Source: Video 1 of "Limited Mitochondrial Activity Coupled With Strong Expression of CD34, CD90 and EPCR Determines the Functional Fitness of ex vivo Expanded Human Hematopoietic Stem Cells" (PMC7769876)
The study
The authors culture CD34+ cells from human umbilical cord blood with cytokines, with or without valproic acid (VPA), and examine surface markers, mitochondrial membrane potential and stem cell function in the cultures, in bulk and cell by cell.

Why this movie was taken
It documents the loading step, at day 0, of the single-cell culture experiment. CD34+ cells in medium are on a Berkeley Lights nanofluidic chip (Beacon platform) with rows of small individual wells, called pens. Loading was at 25°C using Opto-Electronic Positioning (OEP), a force produced with a waveform generator (1.1 V peak to peak), with a set velocity of 5 µm/s. The view is greyscale with no fluorescent marker described. The legend says white circles indicate single cells at day 0; they are not evident in the first and last frames. Whether this chip received cytokines alone or cytokines plus VPA is not stated, nor are the frame interval and scale.

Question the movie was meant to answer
How do the cells move and where are they located relative to the wells during the OEP loading step?

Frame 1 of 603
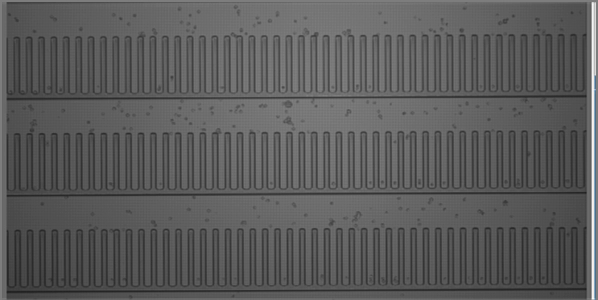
These are CD34+ cells from cord blood, a mix of hematopoietic stem and progenitor cells that normally live in suspension, so an outside force can move them without detaching them from a substrate. In OEP, as known from other work, patterned light switches on a photoconductive floor locally, and the resulting non-uniform electric field polarizes each cell and pushes it by dielectrophoresis. Travel here should therefore reflect the light pattern and the cell's electrical properties, not crawling. Each pen opens into a shared channel and is closed at its far end; medium probably exchanges mainly by diffusion, so a penned cell is fed while its progeny stay together. That lets the study ask whether individual cells keep stem cell features as they divide, with or without VPA, a histone deacetylase inhibitor.

At this moment the population is split. Most cells lie scattered in the channels, many near the pen mouths, and some touch in small clusters that could hinder single-cell picking. Other pens already hold a small round body, usually one, near the closed end, so loading has probably begun before this frame. A few bodies lie partway along pens, possibly in transit. Without a marker, neither viability nor stem cell identity can be read.

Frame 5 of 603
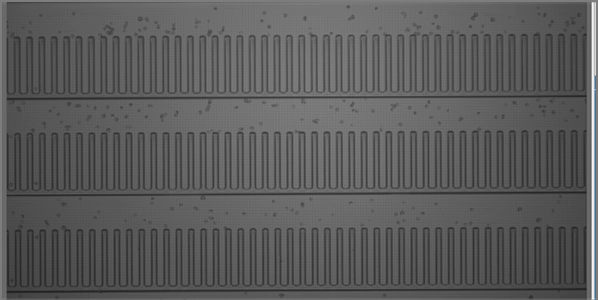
The cells themselves have hardly moved. They hold position at first, then every channel and pen appears to change contents at once, because the view has jumped to the neighbouring stretch of chip. The penned cells were not lost: the few occupied pens at the left edge here, and the channel cells beside them, match the arrangement previously at the right edge.

In this new stretch, suspended CD34+ cells crowd the channels, yet beyond the overlap almost no pen holds one. Cells near the mouths therefore seem not to enter readily by settling or drifting, which supports the idea that OEP put the cells into the pens seen earlier. Loading probably proceeds field by field, and this one looks largely untreated. The overlapping channel cells kept their arrangement, so flow is probably close to stopped.

One body I called possibly in transit, just inside a pen in the bottom row, sits at the same depth in both views, so it was probably stationary.

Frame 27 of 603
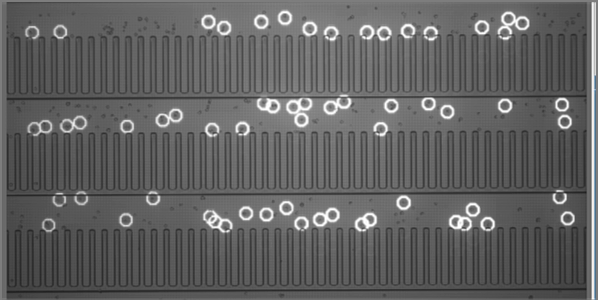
The chip is now selecting cells in this field, but it has not yet carried them into pens. The CD34+ cells first stay in place with no sign of selection. About 60 in the channels are then each enclosed by a ring, still essentially where they had been lying. This supports my reading that the field was untreated, and penning has not visibly begun.

The rings are probably the projected OEP light cages rather than drawn labels, since several break where they meet pen walls. In conductive culture medium, lit zones can push cells away (negative dielectrophoresis, shown on a related light-driven chip, PMC4778053), so a closed ring could hold a cell and push it along as the ring moves.

Selection is partial and not strictly single-cell. The largest clumps near the pen mouths, some dark compact bodies and some apparently single cells are left out, yet several rings enclose a touching pair or a small clump. Those pens would not start from one founder if all of the ring's cargo arrived. The criteria cannot be read here, and being ringed does not establish viability or stem cell identity.

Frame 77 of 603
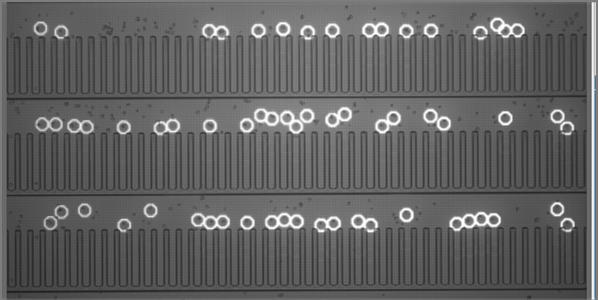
The selected CD34+ cells are now being carried toward the pens, while uncaged neighbours and clumps barely move. Because most dark bodies travel inside their rings and nearby cells do not follow, flow, settling or crawling are poor explanations. Uncaged cells shift only about a tenth of a pen spacing, along the channel rather than toward the pens. This strengthens the reading of the rings as OEP cages, each acting locally on the cell it encloses.

The grip is not perfect. In the middle channel, one touching pair lags to its cage's trailing arc and is left behind, another cage leaves its cargo near the far wall, and a caged clump sheds one member. Fluid drag on a pair or clump probably exceeds what the cage can push at this speed.

Some cells already beside the walls between mouths first back away, then return. Crowded cells also move sideways until neighbours sit about one pen apart, especially in the bottom channel, so each is probably being assigned its own pen. At the end several cells are at the mouths, but none has clearly entered.

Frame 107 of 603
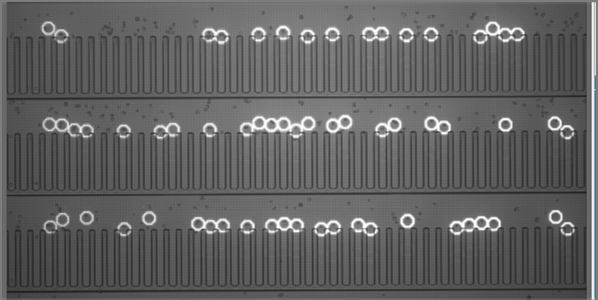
The cages are now bringing the leading CD34+ cells to the thresholds of their pens while the others catch up. In the most advanced cases the ring's leading arc has crossed into the mouth, broken at the two side walls, and the dark body inside is level with the wall tops. These cells are starting to enter, but none is fully penned.

Two paces now show. Cages still crossing the channel cover roughly twice the distance of those already lined up with a mouth. A slower final approach would probably help a cell clear the walls, where cage light is interrupted and the trap may weaken.

Sideways transport can also lose a cell: in the middle channel one cage shifting along the row leaves its body outside its trailing side and goes on apparently empty. In the top channel one cage shifts sideways one way and another the opposite way, while uncaged neighbours stay put, so no common flow drives them. The crowded group in the middle channel is now spaced at about the pen interval, supporting one assigned pen per cage.

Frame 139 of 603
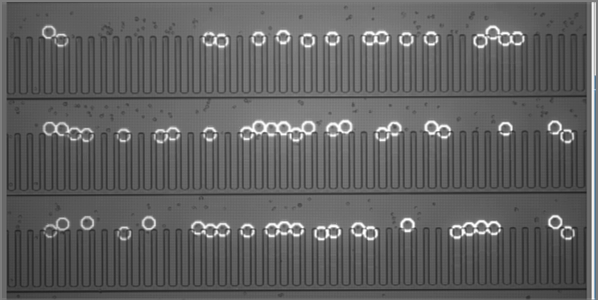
The leading CD34+ cells are now passing into their pens, so loading has moved from lining up to insertion. In the most advanced cases the cage centre lies just beyond the wall tops, yet these cells have covered only a small fraction of the pen depth, and none is near a closed end.

Sideways sorting has essentially stopped. Nearly all cages now move straight toward the mouths by similar amounts, so the two paces noted earlier have largely converged, probably because a common slow insertion step has replaced lateral positioning. Cages that started farther out remain behind, while uncaged neighbours still hold position, again arguing against bulk flow.

Three middle-row cages each have a dark body just ahead of the leading arc, advancing with it, while another body is visible inside the ring. These are extra bodies, not escaped founders: one lay across its pen's mouth before any ring arrived. The lit arc's repulsion probably sweeps such a body ahead of the cage, so a single-cell ring can still deliver two.

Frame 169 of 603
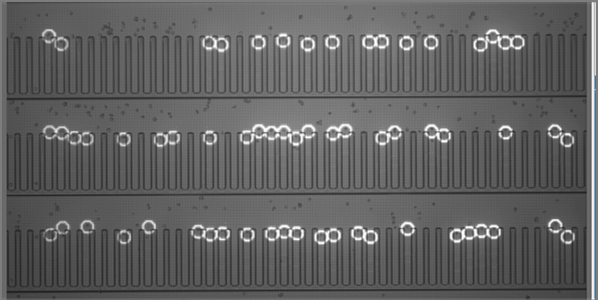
The cages are continuing into the pens as one synchronized group. All advance by about the same small distance, roughly a third of the pen spacing, at a steady pace and with no sideways shift. The leaders' cages now sit almost wholly inside the mouths, while those that started farther out keep their lag and are only reaching or straddling the wall tops. None is near a closed end.

This shared speed refines my first note: the moving light pattern probably sets the pace, while each cell's size and electrical properties decide mainly whether the force beats fluid drag and the cell keeps up. Not all do. In the bottom row an elongated body, probably a touching pair, emerges behind its cage's trailing arc and stays outside the mouth as the cage goes in. Uncaged cells and clumps beside the mouths stay still, even close to passing cages.

In the middle row, the extra bodies ahead of their cages keep their lead as they go deeper, as expected if the leading arcs push them.

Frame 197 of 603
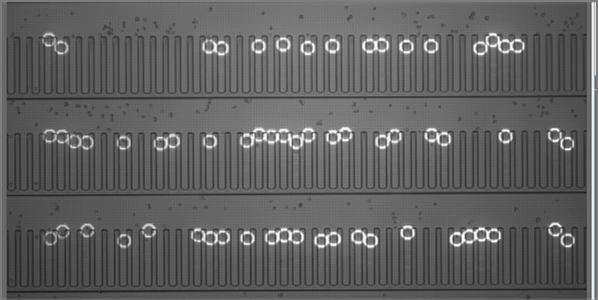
The chip keeps inserting its cages at the same slow, steady pace, and the stragglers are now passing the thresholds. All cages advance together by about a third of the pen spacing, straight along the pens. The leaders are roughly a fifth of the way down, while the last cages are centred about level with the wall tops or just beyond. No cage stalls or turns back.

The mouth is becoming a point of loss. In the bottom row the elongated body shed earlier is now clear of its cage, and at other mouths, including one in the top row and one in the middle row, the dark cargo is lagging into or through the trailing arc. Most of these are pairs or clumps.

Each cage is slightly wider than a pen, so its sides fall on the walls. The walls therefore probably take over sideways confinement, leaving the trailing arc to push the cell inward. With the sides interrupted, a larger or touching pair may slip through that arc more easily. A cage's depth therefore shows intended placement, not confirmed occupancy. The extra bodies pushed ahead in the middle row keep their lead.

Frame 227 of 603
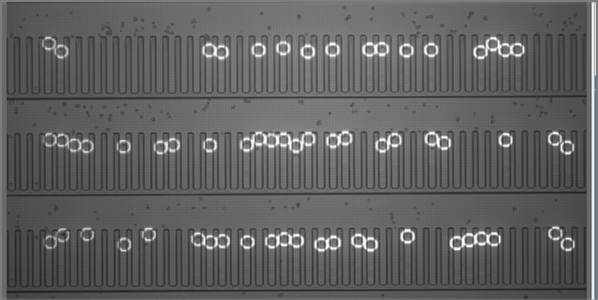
The light pattern is still moving inward at the same slow pace, but some of the selected CD34+ cells are not going with it. Every cage moves about another third of the pen spacing. The leaders are now roughly a quarter of the way down, and the last cages are centred just inside the mouths. Meanwhile dark pairs or clumps appear behind cages at three mouths, one in each row, where those cages had held dark cargo just before. They stay there as the rings recede. A middle-row cage carrying a clump also leaves a single body at its mouth and takes the rest on.

Cargo that lags to the trailing arc and then passes it is probably experiencing more drag, or a weaker trap, than the cage can overcome. The depth differences between neighbouring cages persist, so they probably share one set speed and will reach their final depths at different times.

Depth probably matters for the culture: in similar chips, channel flow penetrates only a short way into a pen, and exchange deeper down is mainly by diffusion. Bodies left at the mouths would be easier to lose if flow resumed. In the middle row, bodies can still be discerned at some leading arcs.

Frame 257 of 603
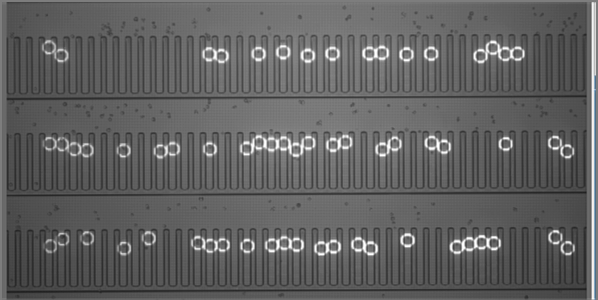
The chip is still pushing its cages inward at the same steady pace, and the last have now cleared the thresholds. Every ring advances by about another third of the pen spacing. The leaders are roughly a third of the way down, while the shallowest sit just inside with their trailing arcs at or past the wall tops. Neighbours keep their depth differences, as expected if the light pattern sets one speed for all.

Two more cages have lost their cargo. In the middle row a body is left between the wall tops as its ring moves in, and in the top row one body that had been visible inside its ring now lies just inside the mouth behind it. The second appears to be a single cell, so clumping is not the only cause of escape.

Neither the dropped bodies nor the uncaged cells by the mouths follow the cages in. Moving a cage into a dead-end pen therefore seems to draw in little surrounding fluid; displaced medium probably slips back past each cell. A dark body is discernible inside some rings but not most, so occupancy is only partly confirmed.

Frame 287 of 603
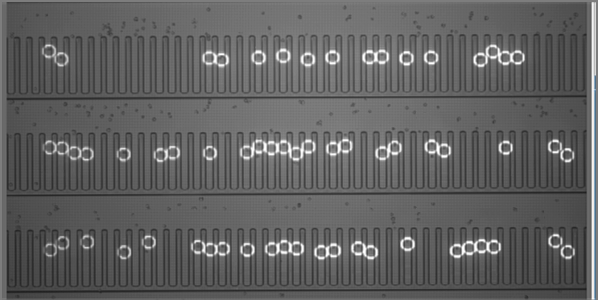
The chip is still driving its cages inward in one synchronized slow phase. Every cage advances about another third of the pen spacing, straight along its pen, so the leaders are now roughly two-fifths of the way down and the shallowest about a fifth to a quarter. The pace has not slackened with depth, as expected if a programmed velocity sets it. Whether it matches the stated 5 µm/s cannot be checked without scale and frame interval.

In the middle row, small dark bodies at the leading arcs of some cages keep their lead while another body is visible inside the ring, so these pens are probably receiving a second body rather than an escaped founder. Another middle-row cage is meanwhile losing a pair, which is starting to show behind its trailing arc just inside the mouth.

Where a dark body can be discerned inside a ring, it usually rides close to the trailing arc, as expected if that arc pushes the cell against drag. Uncaged cells outside the mouths still hold position.

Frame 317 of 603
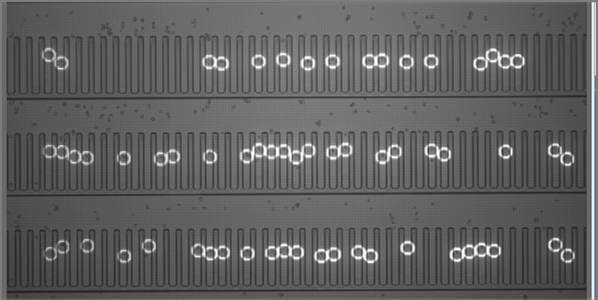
The chip continues the same slow insertion with no new phase. Every cage advances about another third of the pen spacing, bringing the leading cages almost halfway down and the shallowest about three-tenths. If the cells are headed for the closed ends, where bodies lay in the pens loaded earlier, the leaders still have roughly half the pen to cross; that destination is a guess.

The cages near one end of the bottom row are dimmer but keep exact pace. This shows that the pattern moves uniformly, not that the trap is equally strong there: if less light reaches the photoconductor, a cell could lag unseen.

In the middle row, the pair that was slipping out is now clear of its cage and stays just inside the mouth. A small body also comes free behind another cage, although that ring still shows a body inside and one pushed ahead. A cage can therefore lose, keep and gather bodies at once. Uncaged cells outside the mouths stay put, so there is no sign of bulk flow strong enough to carry them.

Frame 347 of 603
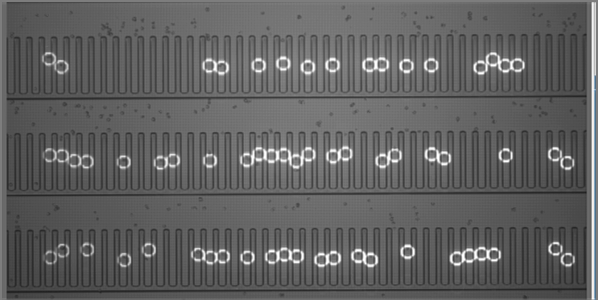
The chip is still driving its cages inward at an unchanged pace. Every cage advances about another third of the pen spacing, so the leaders are now just past halfway and the shallowest between a third and two-fifths of the way down. No cage stalls or shifts sideways.

Two middle-row cages start to lose their cargo well inside the pens. In each, dark bodies that had ridden near the trailing arc begin to show behind it as the ring moves on. Escape is therefore not confined to the mouth; the repulsive barrier probably remains marginal for some pairs throughout the pen.

Near one end of the middle row, bodies already lying close to the closed ends of their pens, with no ring around them, stay in place while the cages move. A deposited cell therefore seems to need no continuing light to stay put, probably because the fluid there is nearly still and these suspension cells have little motility over so short a time. Other middle-row cages still carry a discernible dark body, and bodies pushed ahead of a leading arc still advance.

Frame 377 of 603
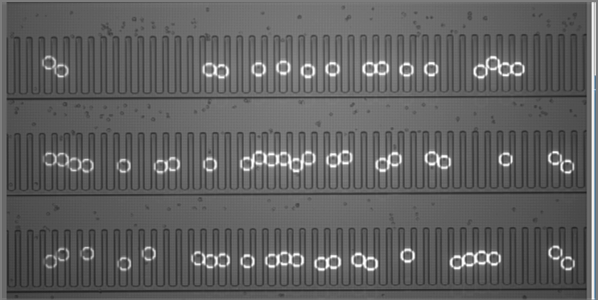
The chip is still moving its cages inward at the same slow pace, but two middle-row cages are now going on without their cells. Every cage moves about another third of the pen spacing, putting the leaders about three-fifths of the way down and the shallowest just over two-fifths. The depth order among neighbours is unchanged, and no cage is yet at a closed end.

In one of the two pens, a touching pair now lies clear behind its ring about a quarter of the way down; in the other, a similar small group lies about a third of the way down. Both had ridden inside their cages near the trailing arc, so they are dropped cargo rather than cells that wandered in. They stay where they were lost, since the pens have too little flow to move them. If viable, they could still found a culture, but from a shallower position and as more than one cell.

Dark bodies remain visible inside other middle-row cages and move with them, and small bodies at some leading arcs are deeper than before, so they are probably still being pushed.

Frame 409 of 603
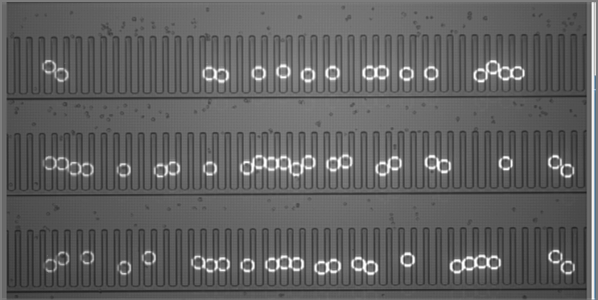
The chip is still driving its cages inward in the same slow phase. Every cage advances about another third of the pen spacing with its depth order unchanged, so the leaders are about two-thirds of the way down and the shallowest about halfway. None has stopped or reached a closed end, so halfway is evidently not the destination. Deeper placement would probably shelter founders better from channel flow, at the cost of longer exposure to the trapping field, whose effect on the cells cannot be read here.

The bodies lost partway down two middle-row pens remain where they slipped out as their cages move away, and no further escape is seen. The cages that were going to lose their cargo probably have done so. A small dark body at one middle-row leading arc still advances with its cage, which supports pushing by the light over independent drift. Dark bodies in other middle-row cages keep up with their rings, but most cages still give no clear proof of occupancy.

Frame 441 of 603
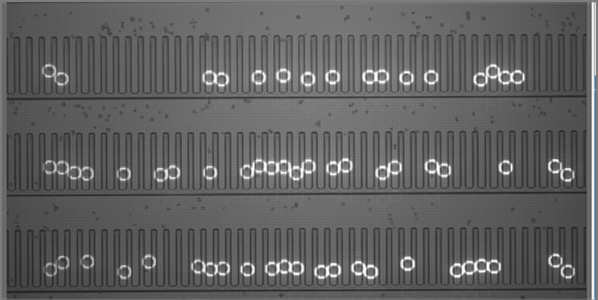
The chip is still pushing its cages inward at the same slow pace, and the leaders are now nearing the closed ends. Every cage advances about another third of the pen spacing, so the leaders are about three-quarters of the way down and the shallowest a little under three-fifths. The leading arcs of the deepest cages have roughly half a ring diameter left before the end wall, yet none slows. Bodies deposited earlier near the closed ends of pens at one end of the row lie only slightly deeper, which supports a deep-end destination.

Neighbours keep their depth differences. If the program has one target depth, the leaders should stop first and the rest catch up; if all cages are given the same travel, the stagger will remain.

The small bodies pushed ahead of some middle-row cages still move with them. In other pens, the bodies that slipped from their cages stay at the mouth or partway down while the emptied rings recede, so an advancing ring does not mean that a founder is advancing.

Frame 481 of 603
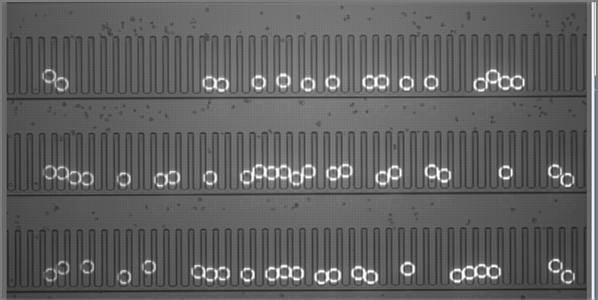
The chip has now brought the leading cages almost to the closed ends, still without slowing. Every cage advances straight inward by about two-fifths of the pen spacing, the usual pace over a slightly longer interval. The leaders' centres are about 85% of the way down and the shallowest about two-thirds. The deepest leading arcs nearly touch the end wall, so the pattern must soon stop, change or run onto that wall. Neighbours keep their depth differences, leaving the choice between one shared depth and equal travel open.

In the middle row, the pair dropped about a quarter of the way down one pen and the small group dropped about a third of the way down another stay put as their emptied cages recede. They lie deeper than the bodies lost at the mouths, so they are probably more sheltered from flow and, if viable, could still found those cultures.

Dark bodies inside other middle-row cages still keep up, and at least one cage still has a second body ahead of its leading arc.

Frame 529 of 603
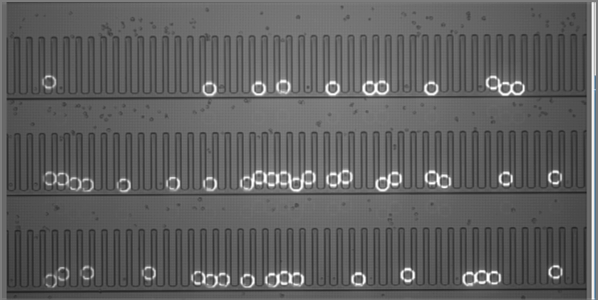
The chip has begun releasing the CD34+ cells it has delivered. Cages that reach the closed end switch off one after another, deepest first, starting in the bottom row. About a dozen are gone by the end, while the rest keep advancing at the usual pace, by about half a pen spacing. This favours one shared target depth over equal travel: later cages are reaching the depth at which the leaders were freed.

Release also tests occupancy. In several vacated pens, most clearly in the top row, a single small dark body remains where the cage was centred, just short of the end wall. Those cells therefore kept up even when the ring hid them. Other vacated pens are too faint to judge. Once freed, the clearest bodies stay put, supporting the view that no light is needed to hold them in this nearly still fluid.

The pair that slipped out partway down one middle-row pen also remains where it was lost, while its cage, now apparently empty, continues toward the closed end. Delivery of a ring does not show delivery of a cell, let alone viability or stemness.

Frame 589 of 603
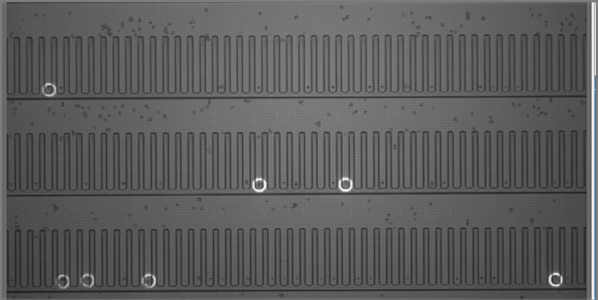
The chip is finishing delivery, and most selected CD34+ cells now lie free near the closed ends of their pens. Of 62 cages, only seven remain. The rest switched off as each arrived, deepest first, while the stragglers kept the same pace. The last cages now sit at about the depth where earlier ones vanished, which strongly supports one shared target rather than equal travel.

Of the 55 vacated pens, 43 show a dark body, and these bodies form a nearly level line just short of the end wall. The starting stagger has therefore been erased, and these cells stay put without light, in fluid that is probably almost still. Several pens hold a larger, irregular or two-part body, possibly a doublet or a founder plus a body pushed ahead of its cage.

The other 12 vacated pens show no body at the closed end. These match the cages that lost their cargo on the way: some left it in the channel, most at the mouth, and two partway down middle-row pens. Most of the lost cargo was a touching pair or clump. Channel cells shift only about a tenth of a pen spacing along the channel, and none is drawn in.

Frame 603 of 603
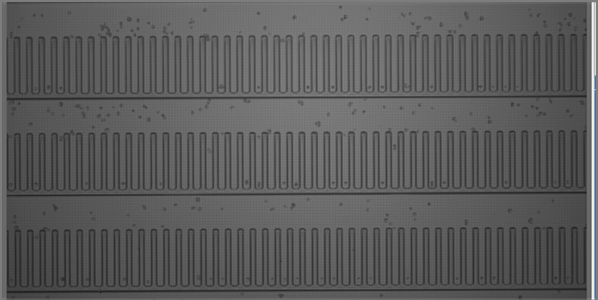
The chip has finished loading this field: the last seven cages switch off within a short time, leaving their CD34+ cells free near the closed ends of their pens. They go out at the depth where earlier cages vanished, completing the case for one shared target. Freed bodies stay put, while uncaged channel cells shift together by about a tenth of a pen spacing along the channel, so the pens shelter their cells from residual channel motion.

Release reveals what the last rings held. The top-row pen and one middle-row pen each show a single compact dark body. The other middle-row pen holds an elongated, two-part body, probably two cells in contact; this is a pen whose cage had pushed a second body ahead since the mouth, so it probably received both.

In all, 50 of the 62 caged pens hold a visible body at the closed end, about four in five, and 12 do not. A ring therefore marks an intended single cell, not a proven founder. Overall, light moved chosen cells from channel to pen; cytokine or VPA effects on stemness would emerge only during culture.

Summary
CD34+ cells are moved on this chip by light: lit zones of the floor probably set up non-uniform electric fields that repel cells, so a closed ring can hold one and push it. No frame interval is given, so times are frame numbers. At frame 1 the view shows a stretch where many pens already hold bodies. By frame 5 it has jumped to a neighbouring, mostly unloaded stretch. By frame 27, 62 rings enclose selected channel cells, several of them touching pairs or small clumps. Through frames 77–107 the cages cross the channel and line up with individual pens. From about 139 to 481 they move straight inward at a nearly constant pace, keeping their depth differences. Not every cell keeps up: 12 cages lose their cargo between about frames 40 and 375, three in the channel, seven at or near the mouth and two deeper in the pen. By 529 cages are switching off on arrival, deepest first; seven remain at 589 and none at 603. At the end 50 of the 62 caged pens show a body at nearly one level just short of the closed end.

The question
The movie answers the question clearly for path and position. Selected cells start scattered in the channels (frame 27), move to separate pen mouths (77–107), enter as a synchronized group (139–481) and, in about four cases out of five, end near the closed ends (529–603). Uncaged cells drift only about half a pen spacing along the channel over the whole loading, and not toward the pens, so flow, settling and crawling are poor explanations for penning. It answers only partly for mechanism and occupancy. The field itself is not visible, the 5 µm/s setting cannot be checked without scale and frame interval, and some pens probably hold two bodies. Viability, stemness and VPA effects are not addressed.

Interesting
1. Cages leak, and mostly lose pairs and clumps. The cargo rides near the trailing arc, then passes it and is left behind, while the empty ring completes its run. The losses are clear; that drag on larger cargo causes them is a guess, and at least one apparent single cell was lost too. Test: vary the set velocity and voltage and count losses for single cells and doublets.

2. Some pens may not be clonal. Three middle-row cages push a second body ahead of them, and several pens end with a large or two-part body. Two founders could mimic a division or mixed fates. I am fairly confident of the extra bodies, less so that they are living cells. Test: a nuclear dye or high-magnification image at day 0, or founders in two label colours.

3. Selection and loss together may bias the sample, since the largest clumps and some dark compact bodies are never caged and many caged pairs are dropped. The bias is a guess. Test: compare CD34, CD90 and viability staining in penned and unpenned cells.

4. Freed cells stay put without light while channel cells drift slightly, so the pens shelter them from channel motion. Low motility is shown only for this short time. Test: long imaging with tracer beads, with and without a CXCL12 gradient, which induces CD34+ cell migration in other work (PMC5810108).

